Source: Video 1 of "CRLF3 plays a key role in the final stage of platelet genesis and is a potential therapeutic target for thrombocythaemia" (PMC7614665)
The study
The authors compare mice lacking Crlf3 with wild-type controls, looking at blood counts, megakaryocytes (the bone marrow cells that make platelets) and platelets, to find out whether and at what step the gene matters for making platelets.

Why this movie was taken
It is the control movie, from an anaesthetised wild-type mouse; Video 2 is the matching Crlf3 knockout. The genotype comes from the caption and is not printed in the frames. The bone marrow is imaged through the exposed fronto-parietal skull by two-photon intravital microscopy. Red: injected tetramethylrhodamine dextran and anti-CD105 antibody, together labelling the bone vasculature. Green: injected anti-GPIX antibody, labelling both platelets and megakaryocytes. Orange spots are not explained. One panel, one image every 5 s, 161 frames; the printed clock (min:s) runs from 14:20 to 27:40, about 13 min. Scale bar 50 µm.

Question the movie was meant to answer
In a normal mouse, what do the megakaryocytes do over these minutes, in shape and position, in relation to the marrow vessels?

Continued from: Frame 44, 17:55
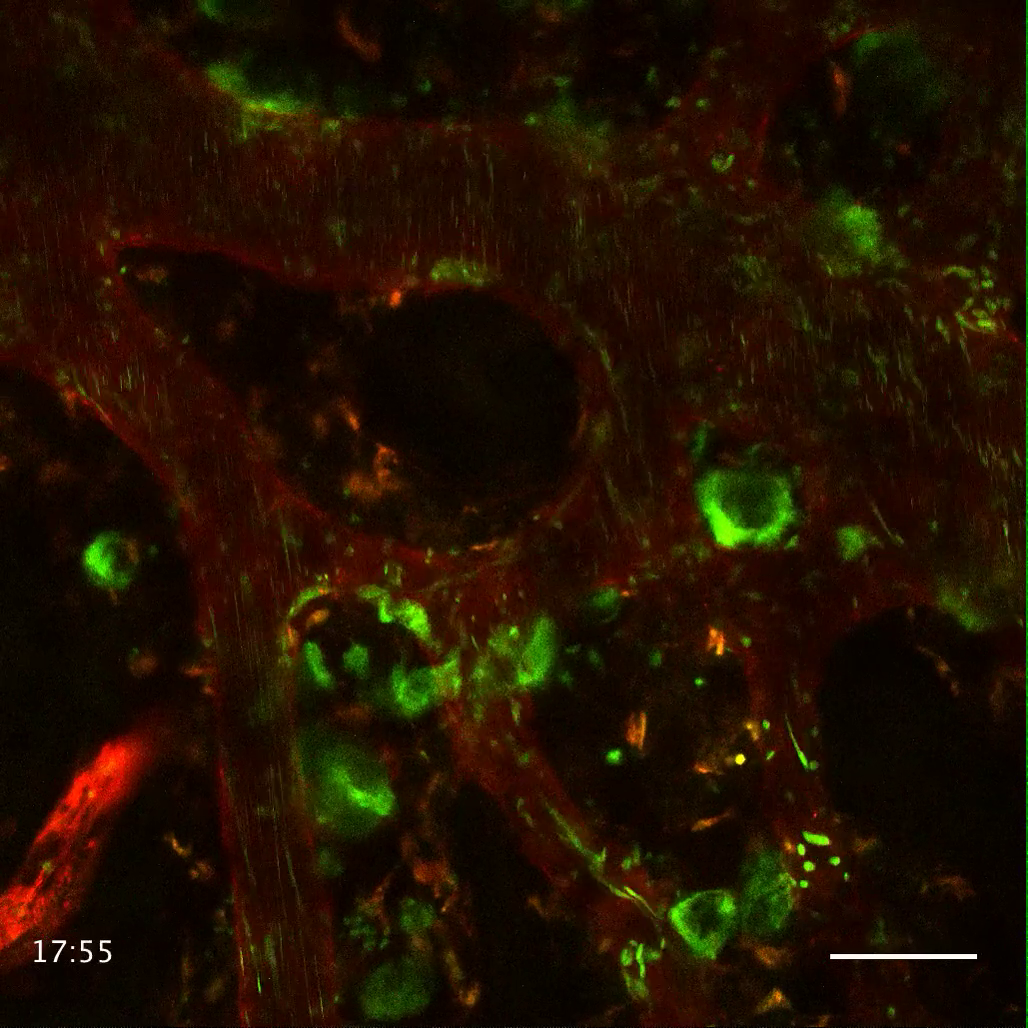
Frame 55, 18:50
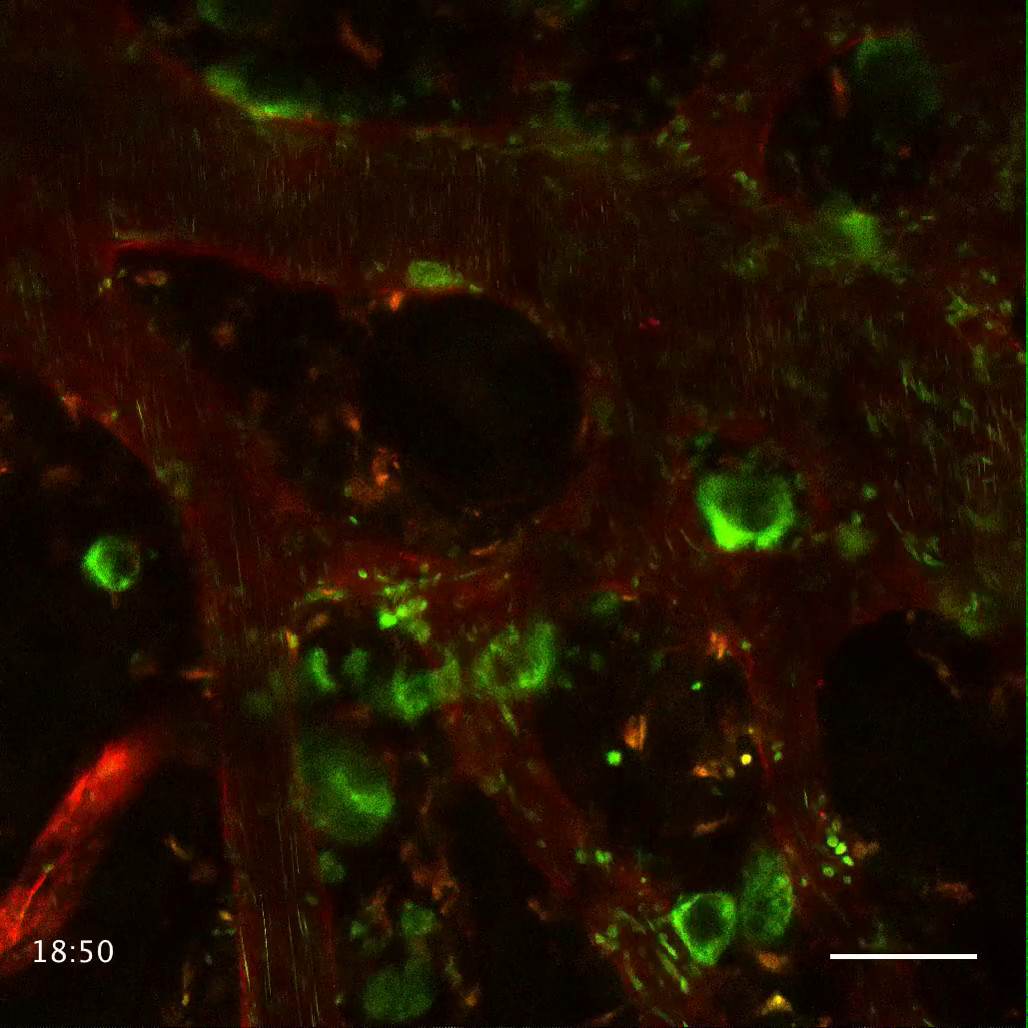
The megakaryocyte bodies stay put, and the clearest real movement is a GPIX-positive body sliding along the central island's wall. It becomes more compact and shifts about 9 µm along the endothelium, far slower than the blood, so it stays in contact with the wall. It could be a rolling fragment or a crawling cell carrying platelets. A second, fainter body clings to the same island's flank, further back along that wall.

The junction cluster, a smooth, lobed mass at 17:55, becomes knobbly from about 18:20–18:30, as adherent platelets rearranging or joining might make it. Its more broken look at 18:50, and the fainter curved strand beside it, come in one 5 s step with a change of focal depth: stationary structures elsewhere dim, while the touching pair sharpens and brightens. That last change is therefore not evidence of a process breaking up or of platelet release.

In the right-hand branch, rounded bodies give way to streaks around 18:15, then return by 18:50, supporting intermittent flow. Many are only about 3–4 µm across, near platelet size, so my preplatelet suggestion applies at most to the larger ones.

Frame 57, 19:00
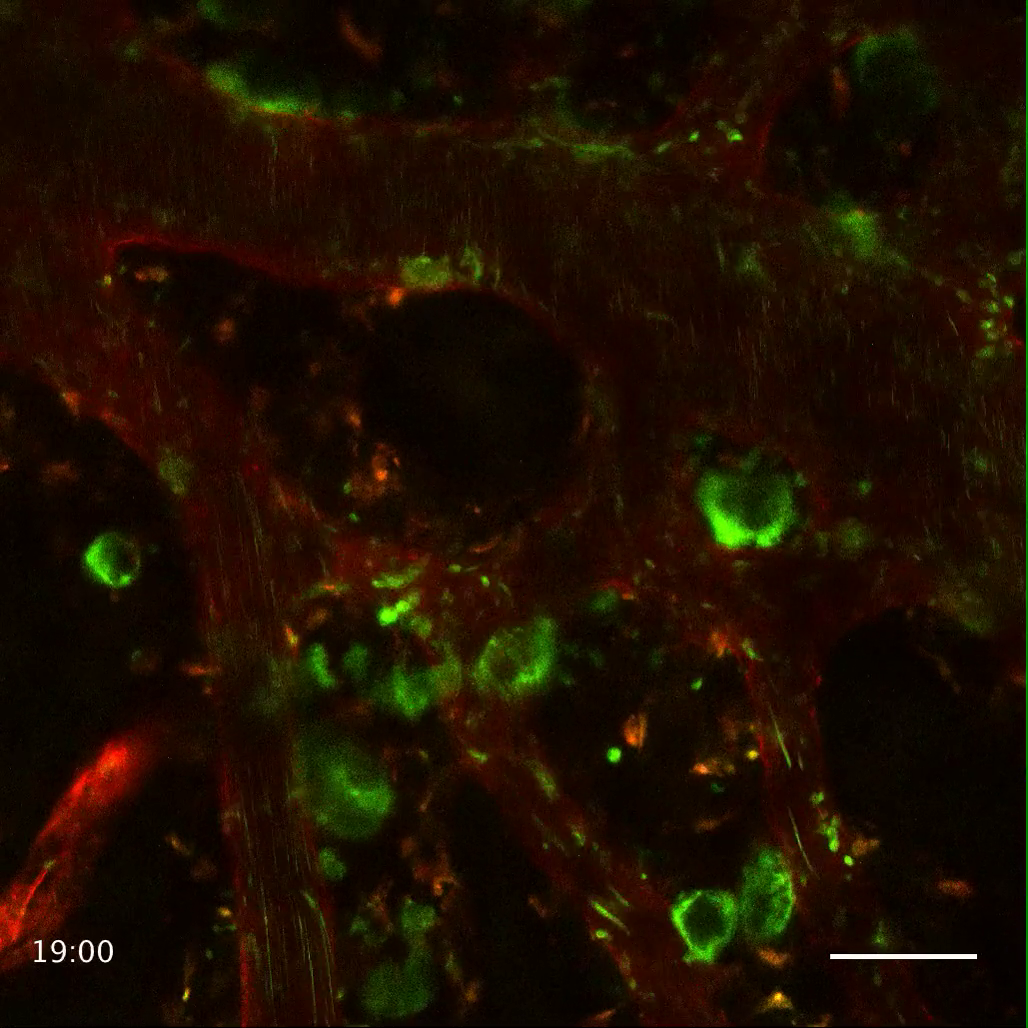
The megakaryocytes stay in place over these 10 s, while blood in the branches speeds up or reorganises. The junction cluster keeps a bright core in the same position, with a short, elongated piece just above it. The focal depth is still settling after its recent change, so the cluster's smaller apparent size does not show dispersal; its core is anchored.

In the right-hand branch, the group of rounded bodies first draws into a chain, then a few remain near the wall while two thin streaks, each about 20 µm, lie along the lumen. Faster flow past slow or briefly adherent platelets would explain this mixture, although the streaks could also be proplatelet-like fragments.

The pale body on the central island's sinusoid wall stays put, and a separate irregular piece appears beside it within the last 5 s. It may have come off that body or arrived with the blood. In the branch beside the touching pair, the bundle thins to a few streaks, another passing burst.

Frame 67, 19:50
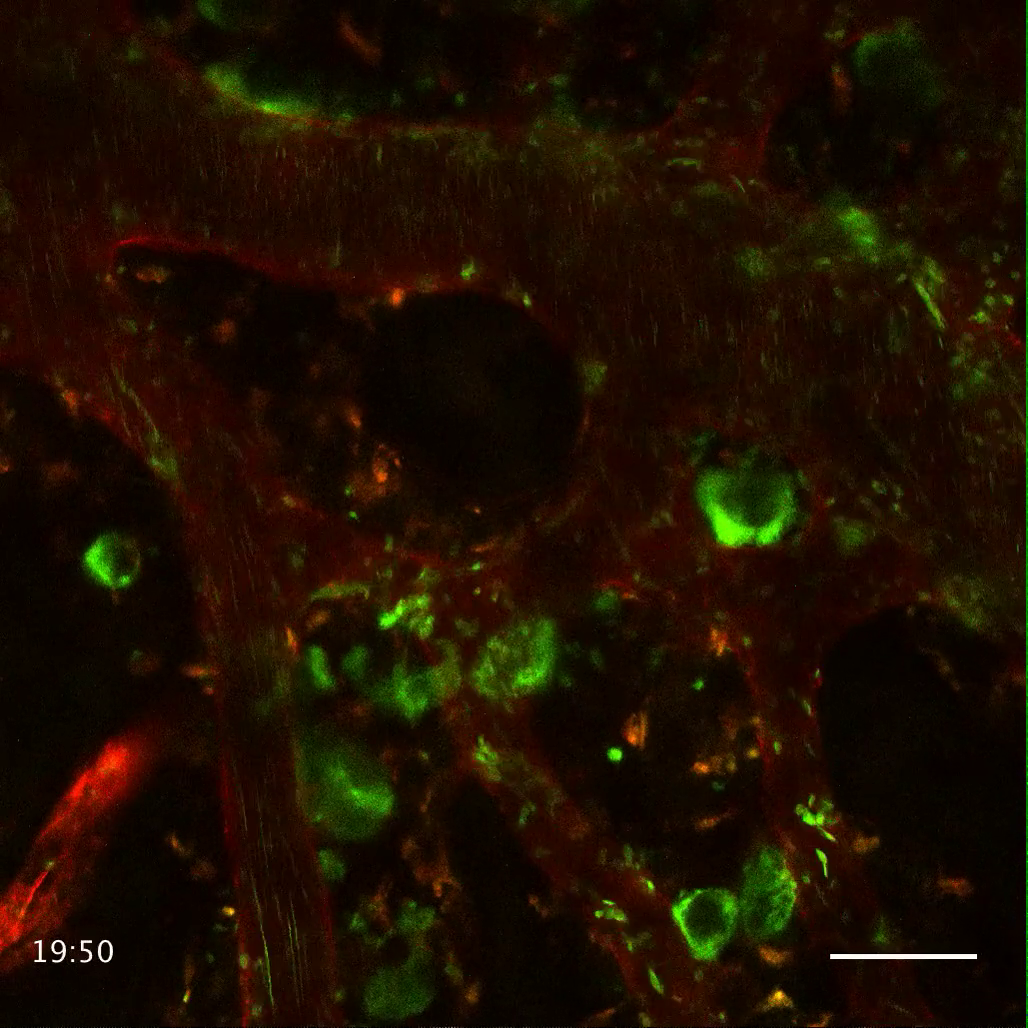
The pale body on the central island's sinusoid wall is lost in this interval, while the megakaryocytes keep their places and outlines. It stays on the wall with its irregular neighbour until 19:25. By 19:35 only small bright pieces mark the site, and by 19:50 one or two spots remain. After about 100 s of wall contact it may have broken up into platelet-sized pieces, as a megakaryocyte fragment or loose platelet clump could, or its main part may have been swept off. A second, fainter body further back on the same island's wall has meanwhile crept about 6 µm in the same direction, so slow travel along this endothelium is not unique to the first.

In the right-hand branch, a knot of small bodies recurs at nearly the same wall site from 19:10 to 19:50, shifting between clumps, chains and a forked tangle. Platelets probably slow or catch there briefly; a tethered proplatelet is less certain without a visible source cell. By contrast, the bundle beside the touching pair swells at 19:35 and thins within 5 s, another passing burst. The junction cluster keeps its place, supporting continued anchoring.

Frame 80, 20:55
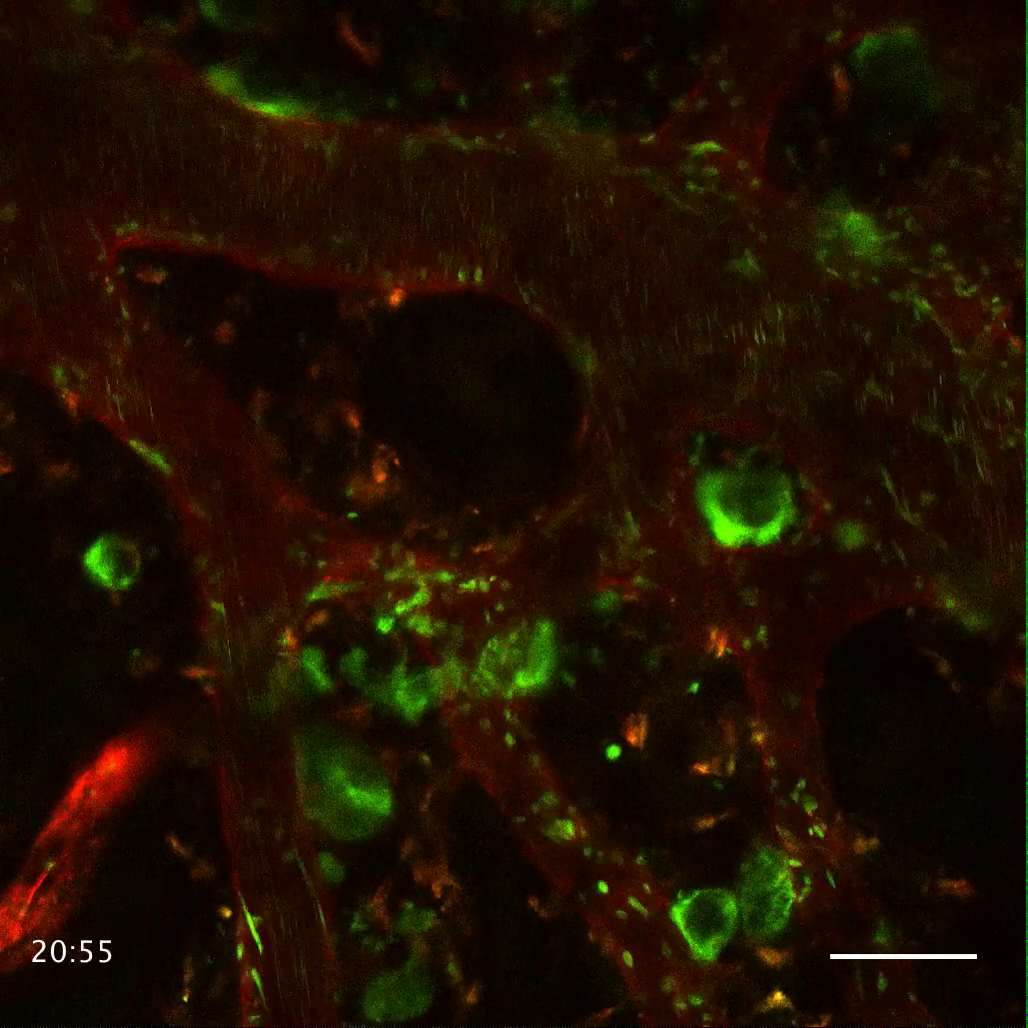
The megakaryocytes remain seated with their outlines intact for another 65 s, while blood flow brings platelets and larger pieces past them in waves. In the branch beside the touching pair, a burst of short, rounded bodies arrives at 20:00–20:10, the branch is sparse by 20:20, and scattered ovals return from 20:45. The ovals are separate and little smeared, so flow is probably slow at that moment; most are near platelet size, with a few larger ones that could be fragments or small clumps.

The junction cluster keeps its place but changes shape. A compact bead about 5 µm across now lies at its lower end, visible from about 20:20, and by 20:55 a row of short pieces about 14 µm long lies beside it. Persistence argues that the bead is anchored, perhaps a rounded end of a process or adherent platelets; the row may be new arrivals.

In the right-hand branch the knot loosens, yet small bodies keep reappearing near the same wall, supporting repeated slowing or brief adhesion there.

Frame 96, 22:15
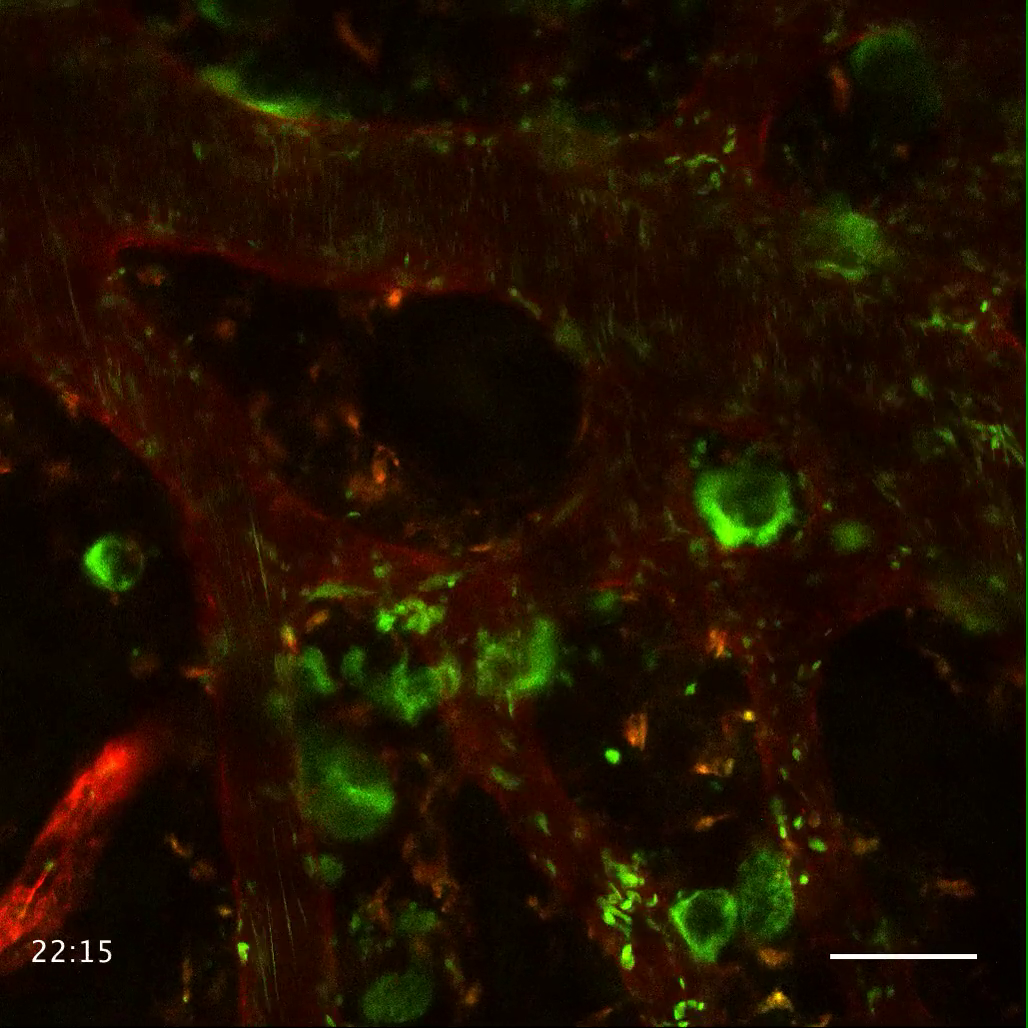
The megakaryocytes stay seated for another 80 s with no visible rupture, while the branch beside the touching pair switches from fast to apparently slow passage of GPIX-positive material. It is fairly sparse at 21:20. Thin streaks up to about 20 µm long then lie along the lumen at 21:50 and 22:00, starting just beside the patchy junction megakaryocyte. They could be proplatelets leaving that cell or platelets smeared by flow; no attachment is resolved. By 22:15 a dense tangle of short, curved pieces, spanning roughly 35 µm, sits next to the touching pair. Its sharp, looped pieces suggest slowed flow, with platelets or small fragments bunching. It is absent at 22:10, so it formed within 5 s, and delivery by blood is much likelier than growth from the neighbouring cells.

On the central island's wall, the second body has crept another 10 µm or so along the curve without leaving it, as an adherent crawling cell would; a sticky fragment rolling slowly is an alternative. The junction cluster has drawn into a compact, knobbly mass, and the row beside it is mostly gone, so the row was probably passing material beside an anchored core.

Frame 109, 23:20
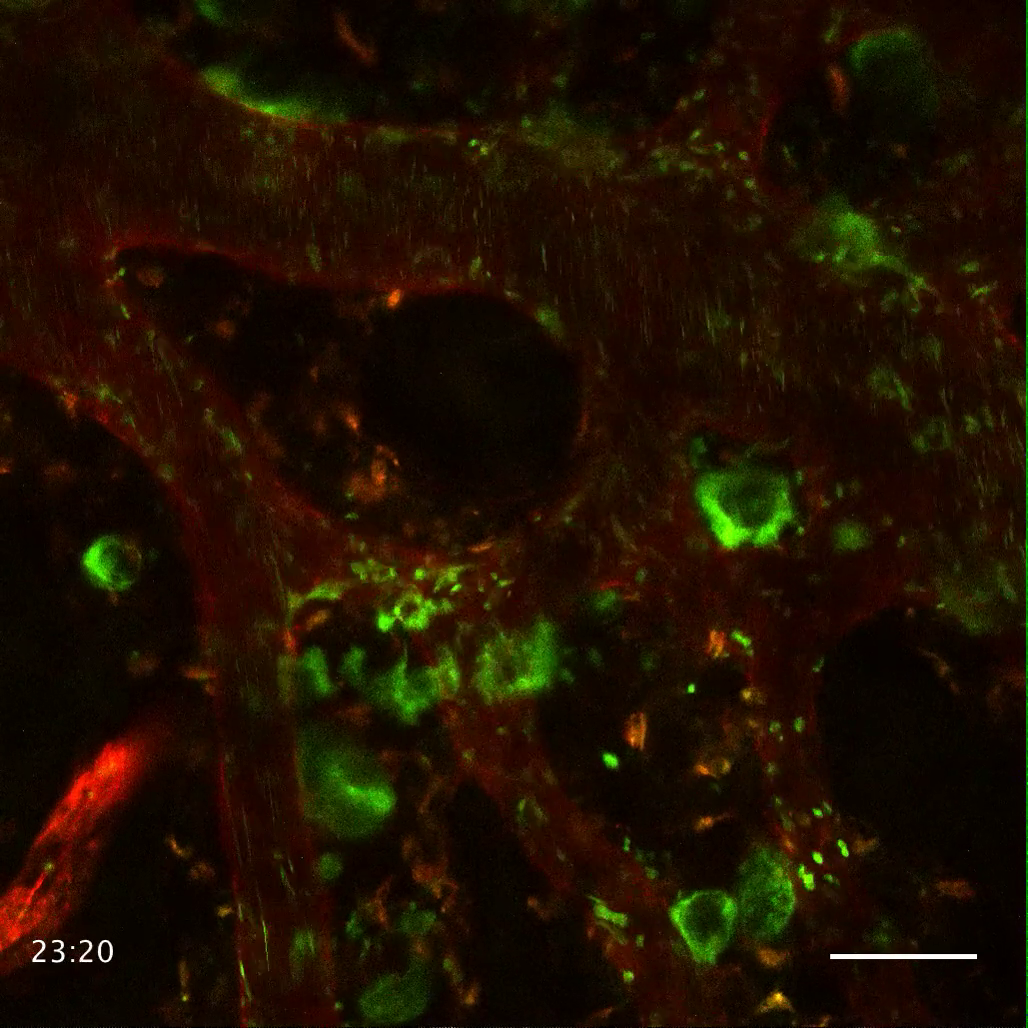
The megakaryocyte that lies against the broad sinusoid at the upper right may now have a process trailing from it. At 22:15 its pale body is rounded, with a bright arc along one edge. By 23:20 a branched, tapering strand about 20 µm long runs from it into the lumen. A proplatelet would look like this, but the strand is not evident for most of the interval, and a separate bright streak lies nearby at 23:10, so platelets passing or catching there are an alternative. Persistence would help decide.

The other megakaryocytes keep their places and outlines. The tangle beside the touching pair loosens within 10 s, supporting delivery by blood. Further groups, including a looser chain just below the patchy junction megakaryocyte at 22:35, follow before the branch thins out by 23:20; release from that cell remains unproven. In the right-hand branch, bright rounded bodies bunch near the oval cell from 23:00, probably slowed platelets. The junction cluster's core stays anchored as small pieces gather beside it.

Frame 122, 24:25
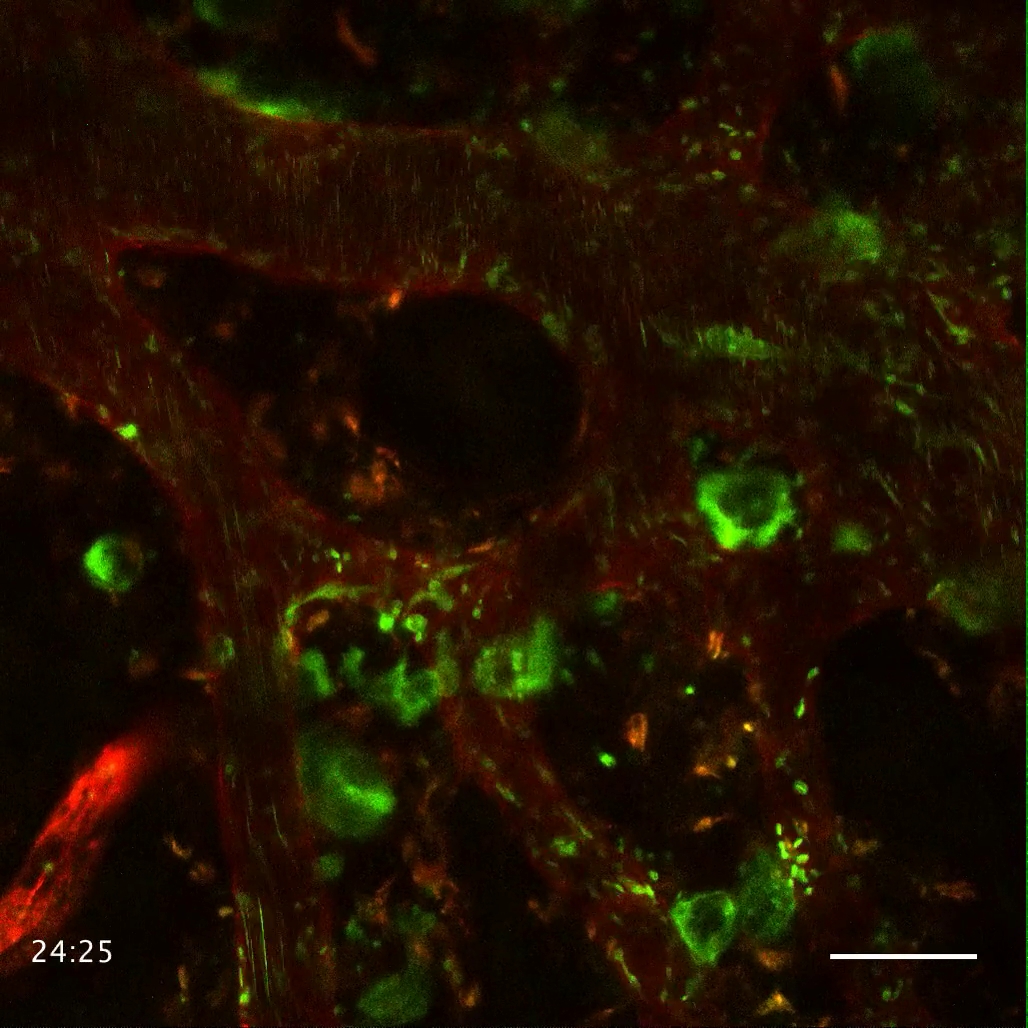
A large GPIX-positive body, probably a proplatelet or megakaryocyte fragment, is carried across the broad sinusoid. At 24:15 it is a strand some 55–65 µm long with a swollen leading end and a thinner trailing tail; at 24:20 and 24:25 the swollen end has advanced along one path toward the central island, about 15–17 µm in the first 5 s. Such steady progress makes this one object, with its ragged look at 24:25 due to motion during the scan. A few micrometres per second is slow, so it is probably dragging along the wall or still tethered upstream; no source cell is visible.

The megakaryocytes stay seated. The process I suggested on the upper-right cell did not last: its trailing strand is gone by 23:30, so passing or briefly caught material fits better. At the right-hand island, an elongated piece from beyond the field's edge meets the hazy patch at 24:15–24:20.

In the right-hand branch, bodies about 2–4 µm across gather beside the oval megakaryocyte, sparse at 23:40 but crowded by 24:25, most likely platelets slowing or adhering. At the junction, the curved strand again follows its original arc while the cluster thins to a few beads, so both look anchored.

